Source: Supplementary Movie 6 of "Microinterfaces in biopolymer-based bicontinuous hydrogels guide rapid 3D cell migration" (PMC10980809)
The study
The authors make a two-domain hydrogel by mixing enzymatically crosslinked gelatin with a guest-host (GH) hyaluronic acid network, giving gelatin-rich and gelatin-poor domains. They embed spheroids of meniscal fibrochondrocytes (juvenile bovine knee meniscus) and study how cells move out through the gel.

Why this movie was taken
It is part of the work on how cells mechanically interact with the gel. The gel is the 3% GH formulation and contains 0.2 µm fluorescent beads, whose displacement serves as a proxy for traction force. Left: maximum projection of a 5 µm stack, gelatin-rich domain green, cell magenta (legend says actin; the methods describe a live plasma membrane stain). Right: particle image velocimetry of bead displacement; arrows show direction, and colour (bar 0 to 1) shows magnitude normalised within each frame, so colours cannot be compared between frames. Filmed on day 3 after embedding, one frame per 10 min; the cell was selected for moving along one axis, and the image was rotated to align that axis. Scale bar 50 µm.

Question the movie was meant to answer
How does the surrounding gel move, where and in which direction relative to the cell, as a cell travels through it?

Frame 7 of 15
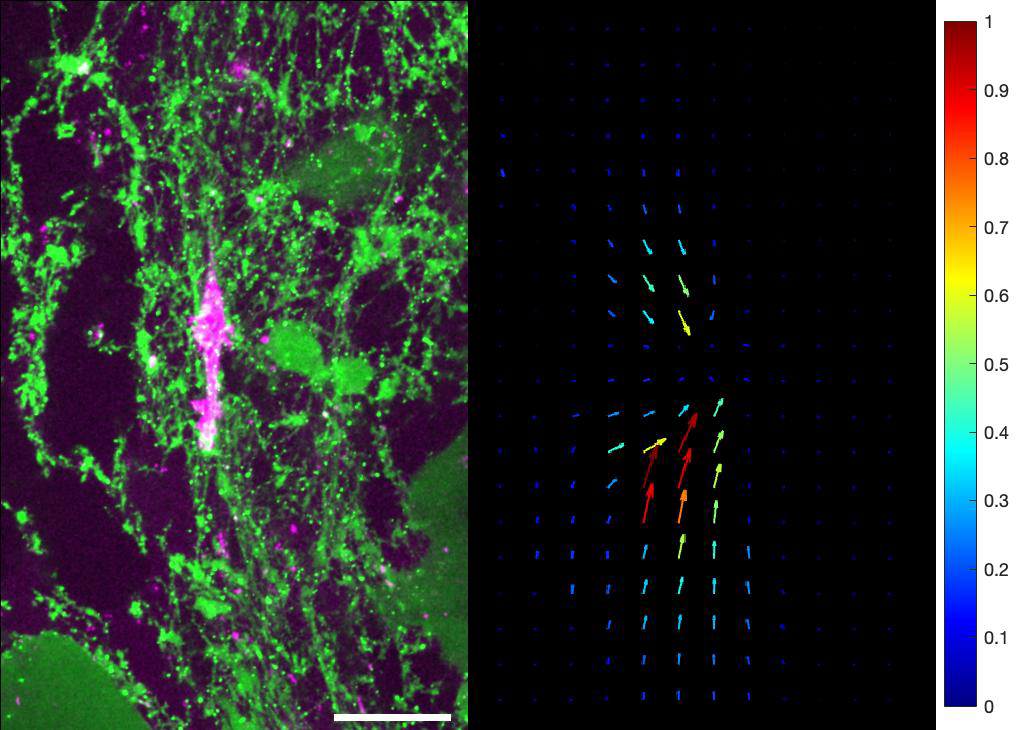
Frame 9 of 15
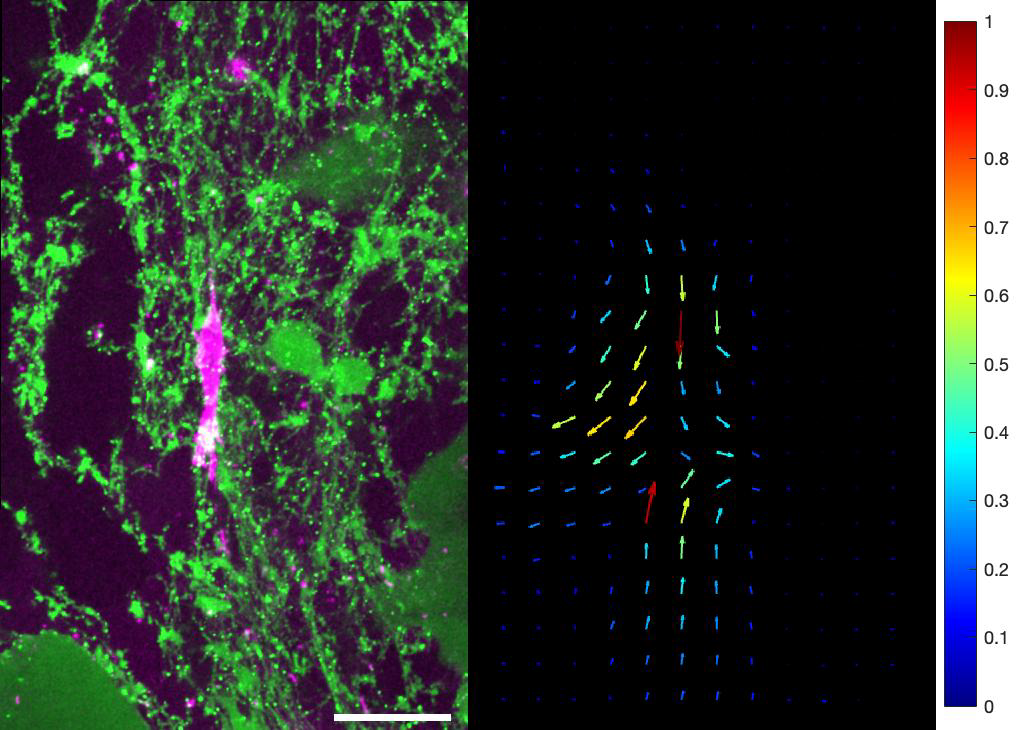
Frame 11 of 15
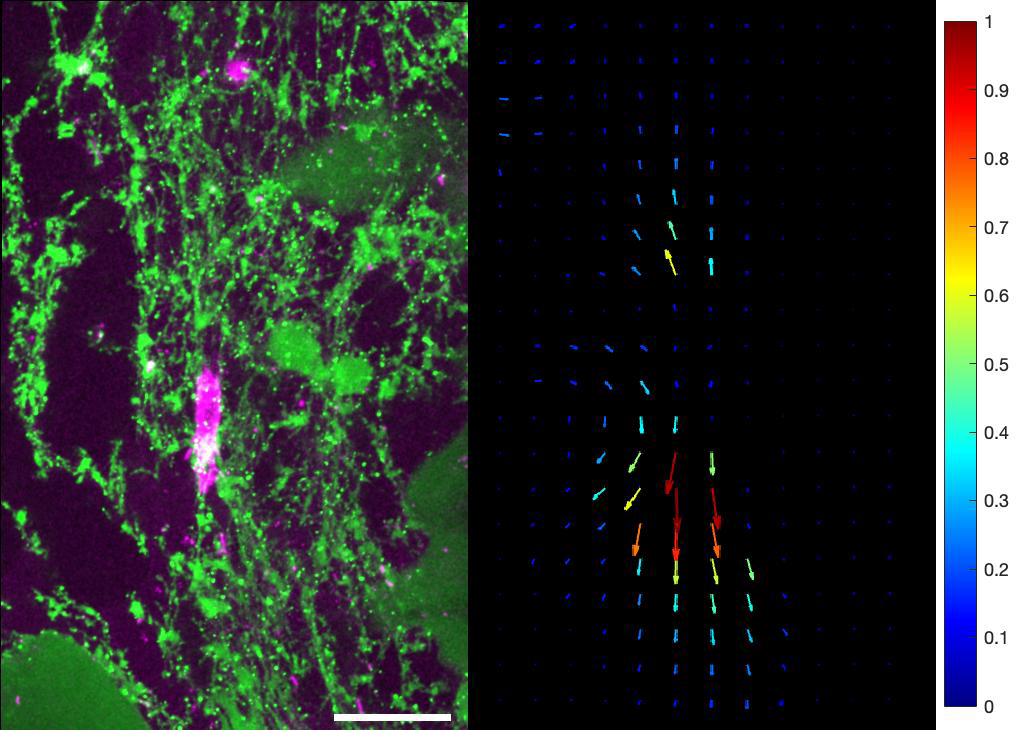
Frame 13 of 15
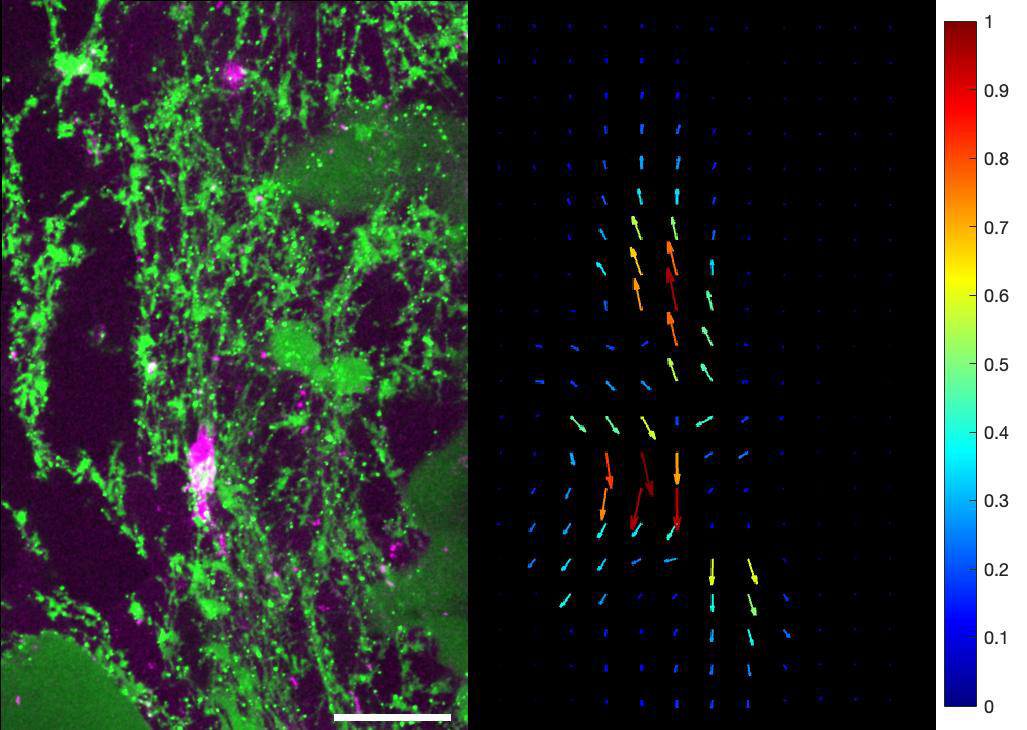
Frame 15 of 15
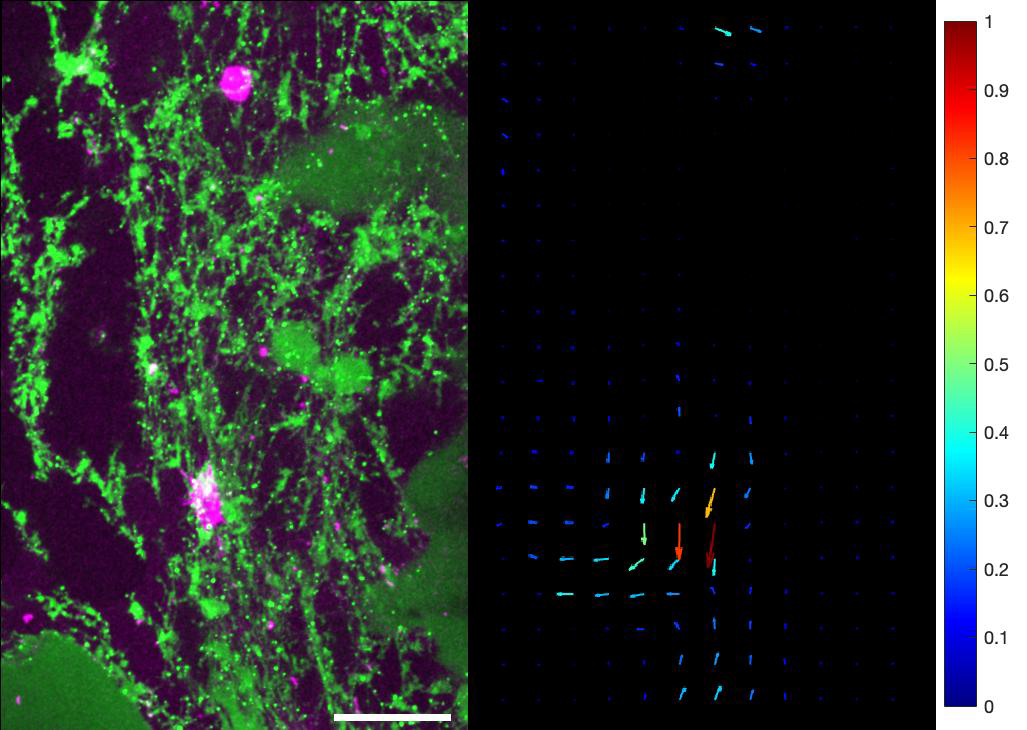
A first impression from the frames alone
Gel ahead is pulled back, recovers, then is carried past its starting position. Seen: vectors ahead of the front point toward the cell up to frame 9, then reverse, and forward motion dominates around the front in frames 11-14. By the strand measurements in the notes, the gel returns to its frame 1 position and ends several micrometres beyond it, while gel farther ahead barely follows. Inference: recoil explains the return but not the overshoot unless the gel was already prestrained at frame 1. The cell body may push like a piston or drag gel forward as it compacts, so one step would combine pulling and pushing phases.

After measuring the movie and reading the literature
Gel beside a crawling cell ends displaced forward
In one filmed cell, gel in its path is first pulled back by up to about 7 µm, and then moved forward past its frame 1 position once it lies beside or just behind the cell, but not while it is clearly ahead of it.

Question: is gel ahead of this fibrochondrocyte pulled back, released, and carried beyond where it began? One cell was available; no other movie can test it, and no stress-free reference or inhibitor movie exists, so cause is untested.

What is seen. I followed gelatin texture stepwise; the method recovers a known shift and drift is negligible. Bead arrows, a second marker, give the same directions. For 90 min gel ahead moves toward the cell, by up to about 7 µm. In the step to frame 11 everything ahead moves forward together, 2.5 µm near the front fading to 0.3 at the image edge, while gel behind moves backward. By frame 15 gel beside the cell is past its frame 1 position: 8 of 8 tracked rows behind the visible front, by 1.2-4.5 µm. Of on-axis rows ahead of the front, 0 of 6 are. So the first reader's 'beside' is right and 'ahead' is not.

What went against me. Integrated tracks suggested gel relaxes once the cell has passed, but direct matching puts gel just behind the rear still about 9 µm forward; I withdraw that claim. Rear retraction does not reliably predict the forward motion ahead: 1 of 4 rear jumps shows it clearly, though 3 of 4 show recoil behind. Motion ahead and behind is anticorrelated overall (rho -0.92), but not significantly within the last five steps. Some matches and one control column failed outright.

Interpretation (inference). An inward-pulling cell moving past a gel point should drag it first backward and then forward, and falling tension near frame 11 explains the whole-field reversal. About 2 µm of prestrain at frame 1 would remove the excess at the front edge but not the larger values beside the cell. Two contributors remain open. The 3% gel is strongly stress-relaxing and keeps about 23% residual strain in bulk tests, so part of the forward shift may be permanent drag. A short-range push is possible, since late forward motion reaches past the visible tip and gel just ahead is slightly shortened relative to frame 1.

Known already. The paper reports pull, forward displacement and release in text and Fig. 4a-c from this movie, with three cells whose plotted values sum by eye to net forward. It does not describe forward motion ahead of the front. The nearest work opened is travelling force dipoles in cell-derived matrix, followed by slingshot recoil and push-pull phases in collagen. What remains is a modest, single-cell extension, not evidence for a piston.

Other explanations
1. Viscoplastic drag: gel carried forward with the cell and left there (about 17%, and a probable contributor). For: gel just behind the rear is still about +9 µm forward at frame 15; 3% gel keeps about 23% residual strain and relaxes stress fast in bulk. Against: prompt two-ended reversal at step 10; the rear could still be pulling that gel, and the movie ends too soon to tell.
2. Piston or short-range push by the compacting body (about 13%). For: steps 12-14 forward motion decays within about 20 µm; on-axis y530 to y630 shortened by about 3 µm over 43 µm relative to frame 1. Against: the largest forward motion is beside the cell body, not ahead; 0 of 6 on-axis rows ahead overshoot; faint protrusions below threshold could explain the shift of the sign change.
3. Delayed recoil to the unstressed position only (about 5%). For: fits step 10 and, given about 2 µm prestrain, the front-edge rows. Against: +4.5 to 9 µm exceeds that estimate, but no reference excludes it.
4. Tracking, projection or drift artefact (about 3%). For: 5 µm maximum projection, changing texture, failed matches. Against: drift small, most controls still, bead PIV gives the same signs.

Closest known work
Nearest: PMC9395190 (opened), fibroblasts in cell-derived matrix with moving contraction-extension regions either side of the nucleus, modelled as phase-shifted force dipoles. Same: alternating pull and release at front and back while advancing. Differs: 1 min frames and divergence/multipole analysis; no cumulative position of a gel point in the passages read.
PMC6414652 (opened): slingshot migration; trailing-edge failure gives large forward and rearward bead displacements. Same: outward motion at both ends, as in step 10. Differs: fibre matrix; fast recoil; here only 1 of 4 rear jumps shows it clearly ahead.
PMC9098560 (opened): bladder cancer cells in collagen; push at front with rear retraction, then pull. Differs: forward motion read as pushing; no cumulative tracking described.
PMC11338266 (opened): pulling plus pushing on the nucleus in confinement, inferred from nuclear shape; no tangential wall displacement detected.
PMC7480866 (not opened, abstract only): push-pull and rear-squeezing model.
Left as new: the cumulative path of gel points (back up to 7 µm, then beyond the frame 1 position beside the cell) and one whole-field forward reversal ahead, in a bicontinuous hydrogel, in one cell.

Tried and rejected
Rear release as sole cause of forward motion ahead: 1 of 4 jumps only, p 0.13. Claim that passed gel relaxes back by frame 15: withdrawn, contradicted by direct matches. Direct frame 1-15 matching as main measure near the front: outliers and poor scores. Drift as cause. Movies 4 and 5 as replicates. Overshoot clearly ahead of the front on the axis: 0 of 6 rows.

